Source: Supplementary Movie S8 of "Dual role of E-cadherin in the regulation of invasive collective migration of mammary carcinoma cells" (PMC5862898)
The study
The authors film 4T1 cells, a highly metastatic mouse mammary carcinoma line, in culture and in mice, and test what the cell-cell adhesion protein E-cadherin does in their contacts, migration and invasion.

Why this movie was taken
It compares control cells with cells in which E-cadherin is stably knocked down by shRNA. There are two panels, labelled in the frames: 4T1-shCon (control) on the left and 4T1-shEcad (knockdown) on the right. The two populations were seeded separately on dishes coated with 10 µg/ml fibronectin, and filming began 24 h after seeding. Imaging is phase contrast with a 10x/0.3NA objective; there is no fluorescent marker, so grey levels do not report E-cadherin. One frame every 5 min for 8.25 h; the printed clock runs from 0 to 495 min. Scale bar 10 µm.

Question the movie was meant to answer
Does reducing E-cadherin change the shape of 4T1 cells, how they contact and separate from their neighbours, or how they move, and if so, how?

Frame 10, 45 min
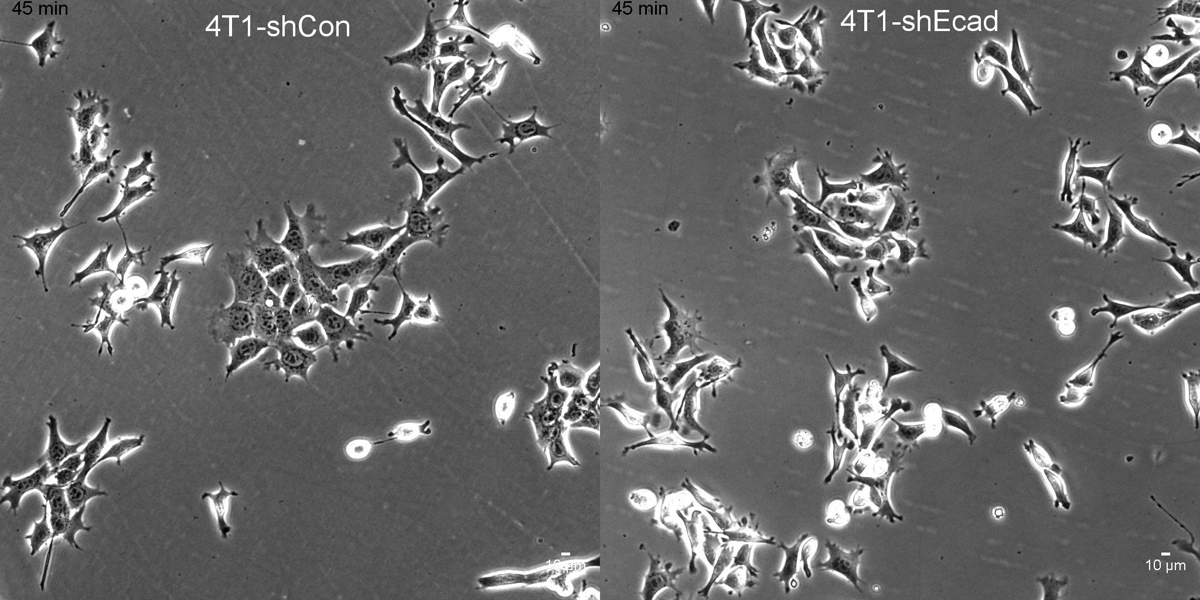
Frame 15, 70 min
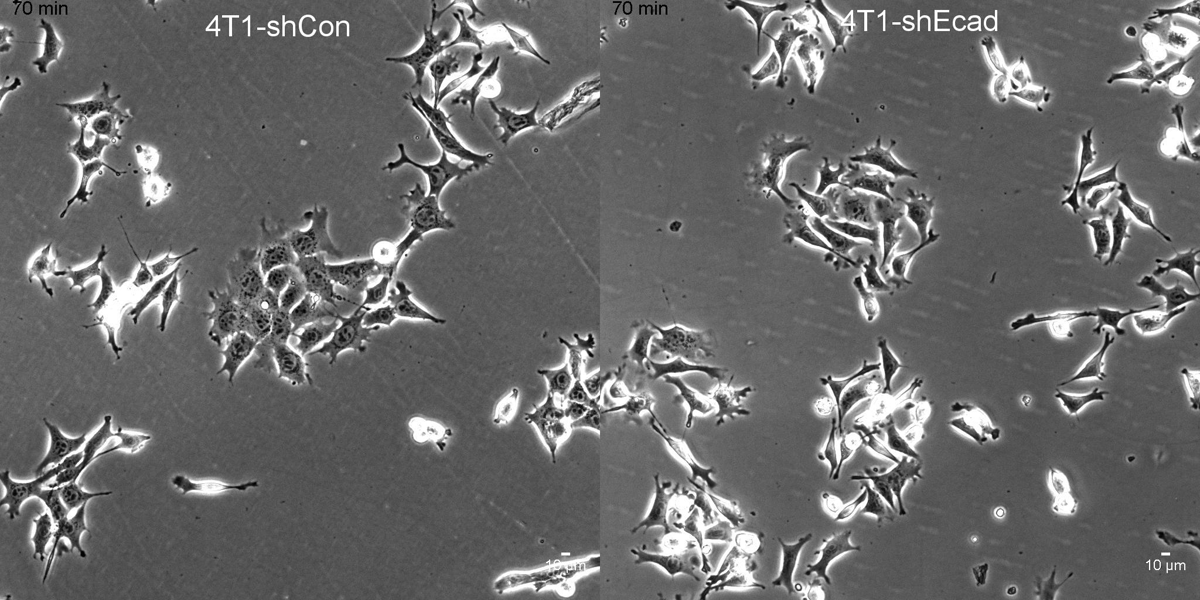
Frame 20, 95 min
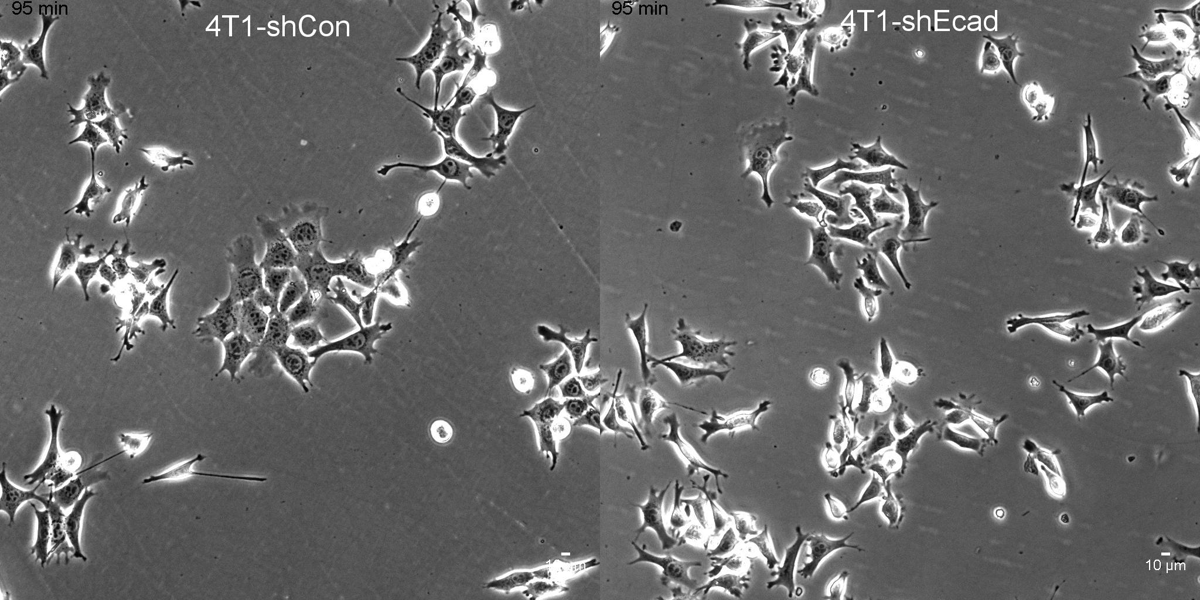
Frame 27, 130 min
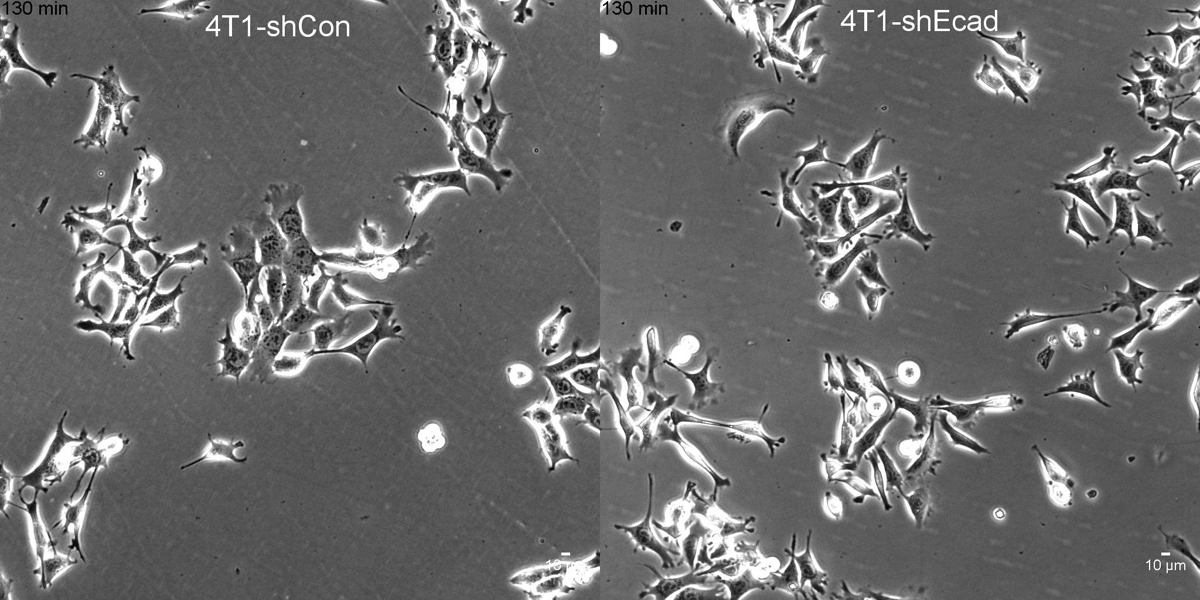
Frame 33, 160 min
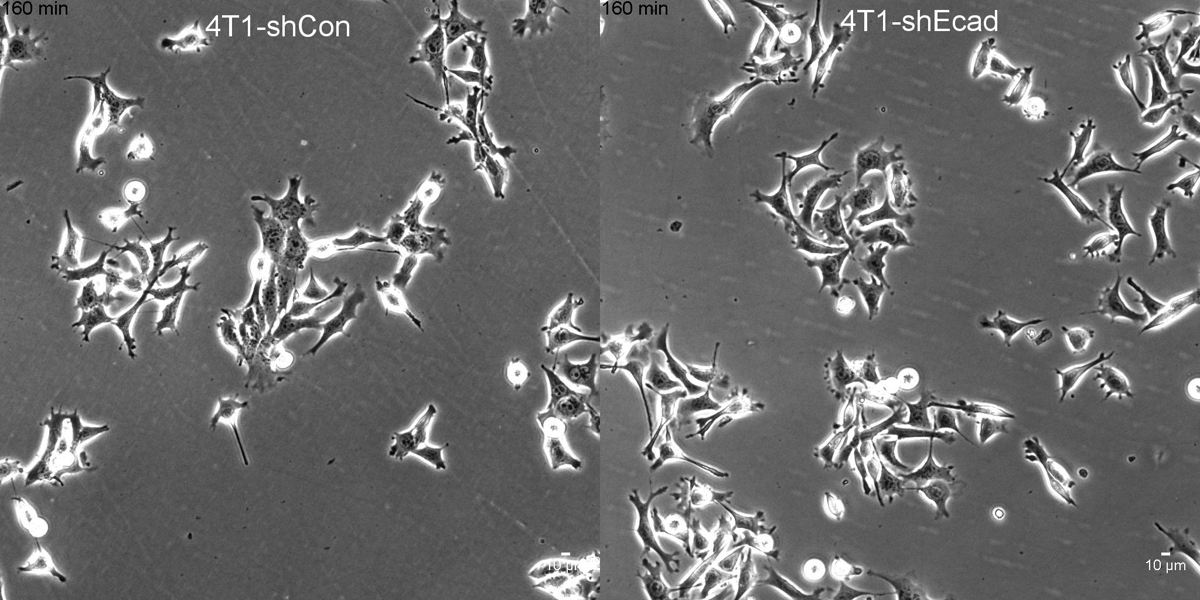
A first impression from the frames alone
One isolated control body seems to yield three, later four, cells in under about 3.5 h. Seen: two lobes joined by a thin tether at 40-45 min snap back into a compact body by 55 min. This body is one smooth sphere by 90-95 min and multilobed at 130 min, then spreads. By about 225-240 min three bodies on slender processes occupy this spot, and by about 295 min there seem to be four, with no obvious arrival from elsewhere. The notes follow a pair, then a trio, but do not explain the count. A normal division gives two cells, and a second round within 1-2 h is not plausible. Inference: either a binucleate or polyploid cell (perhaps a regressed cytokinesis) divided multipolarly, or two stacked sisters rounded and divided almost together. In either case the early 'snap-back' is not simple evidence of E-cadherin recoil, and the later trio tether could be a division remnant.

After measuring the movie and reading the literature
Two tethered cells each divide, giving four
The single body that seemed to turn into four cells was two separate cells that rounded up against each other and then, most likely, each divided once in the ordinary way within about an hour of each other.

The key part cannot be seen: with phase contrast only, nothing shows the inside of the cluster when it looks like one sphere. The claim kept is for one object: its four cells came from two, not one.

In frames 1-8 the object is two spread cells, each with one nucleus. They part to a thin tether, round up, and by 50-60 min are two bright balls in contact. By eye there are three lobes at 65-80 min, one smooth disc at 90-95 min, then four lobes at 120-130 min. Four cells spread; three are clear at 145 min and the fourth is resolved by about 190-225 min. Nothing joins them: one loose cell comes within 28 px at 75-80 min and withdraws.

Was the disc one fused cell? Its bright area is 378-398 px. Five single cells about to divide measure 322-377 px, and one double-volume cell should measure about 544 px. The disc is close to one cell, so the rest probably lies above or below it. In one of the five reference divisions, two daughters likewise closed up into a single smooth disc of 387 px before spreading. Some results go against this. The disc is slightly larger than all five single cells. Automatic lobe counting failed on the saturated cluster. Three lobes returning to a disc fits a finished first division poorly; both cells may instead have divided together at 105-120 min. Fusion is therefore unlikely, not excluded.

Movie S2 shows births. Two of two isolated pairs gave four cells by single sister divisions 50-55 and 80 min apart. Neither passed through a single disc, so S2 supports the timing and not the stacking. That sisters have similar cycle lengths is well established. The present pair were born before filming, so their sisterhood is inferred.

The first reader offered two explanations; the second, two stacked sisters dividing close together, is the better supported. The warning about the snap-back is fair but narrow. It happens as the cells round. Of four tethered rounding cells noticed, two were quickly drawn together and two were not while rounded. Mitotic cells are known to hold the matrix less and neighbours more. Whether these tethers are E-cadherin contacts or division remnants is untested.

The paper says that clusters arise partly after division and plots tether return cycles; the passages and legends searched do not mention this event. I judge it ordinary, with a small practical caution about scoring tethers of dividing cells.

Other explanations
1. Fusion or regressed cytokinesis, then a four-way division (about 6%). For: one smooth disc, slightly larger than all five single cells, then four lobes. Against: two mononucleate cells at the start, and a disc about 30% smaller in area than a fused cell should be. Not fully excluded without markers, because bright area is only a stand-in for volume.
2. One cell briefly engulfed by the other, entosis-like (about 2%). For: near-single-cell outline. Against: the host would have to hold both volumes, no vacuole is seen, four cells survive.
3. Immigration (about 1%). For: a loose cell comes within 28 px at 75-80 min. Against: it never touches and withdraws.
4. Lobes at 65-80 min are blebbing and both cells divide together at about 105-120 min (about 25-30% within the main reading). It gives the same four cells and fits the return to a disc better than a finished first division does.
5. Segmentation or display artefact (below 1%): the four cells are plain by eye and persist.

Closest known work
Nearest: PMC7018508 (passages opened): cycle lengths are similar in sister cells across many cell types. Same: sisters divide close in time. Differs: many tracked lineages, no tethers. Left as new: nothing general, only one more example in 4T1.
PMC5862898 (source, opened): division contributes to 4T1 clusters; tether return cycles. Differs: does not discuss rounding of tethered cells in the passages read.
PMC10104879 (passages opened): mitotic HeLa cells weaken matrix adhesion and strengthen adhesion to neighbours. Could explain rounded cells being held together; force spectroscopy, no long tethers.
PMC6721694 (passages opened): multipolar division after fusion or failed cytokinesis under heat stress; the rival's mechanism.
PMC5505699 (passages opened): mitosis-driven entosis; the engulfment rival.

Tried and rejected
Single-origin body: rejected by two nuclei in frames 1-8. Fusion plus four-way division: disfavoured by disc area against five single mitotic cells, not excluded. Immigration: rejected by spacing and by eye. Automatic lobe counting: worked on the reference dumbbell, failed on the saturated cluster, not used. Automatic division search found five events but missed this cluster, so it gives no rate. A bottom-edge lineage in Movie S2 was viewed but was crowded at the edge and not counted.

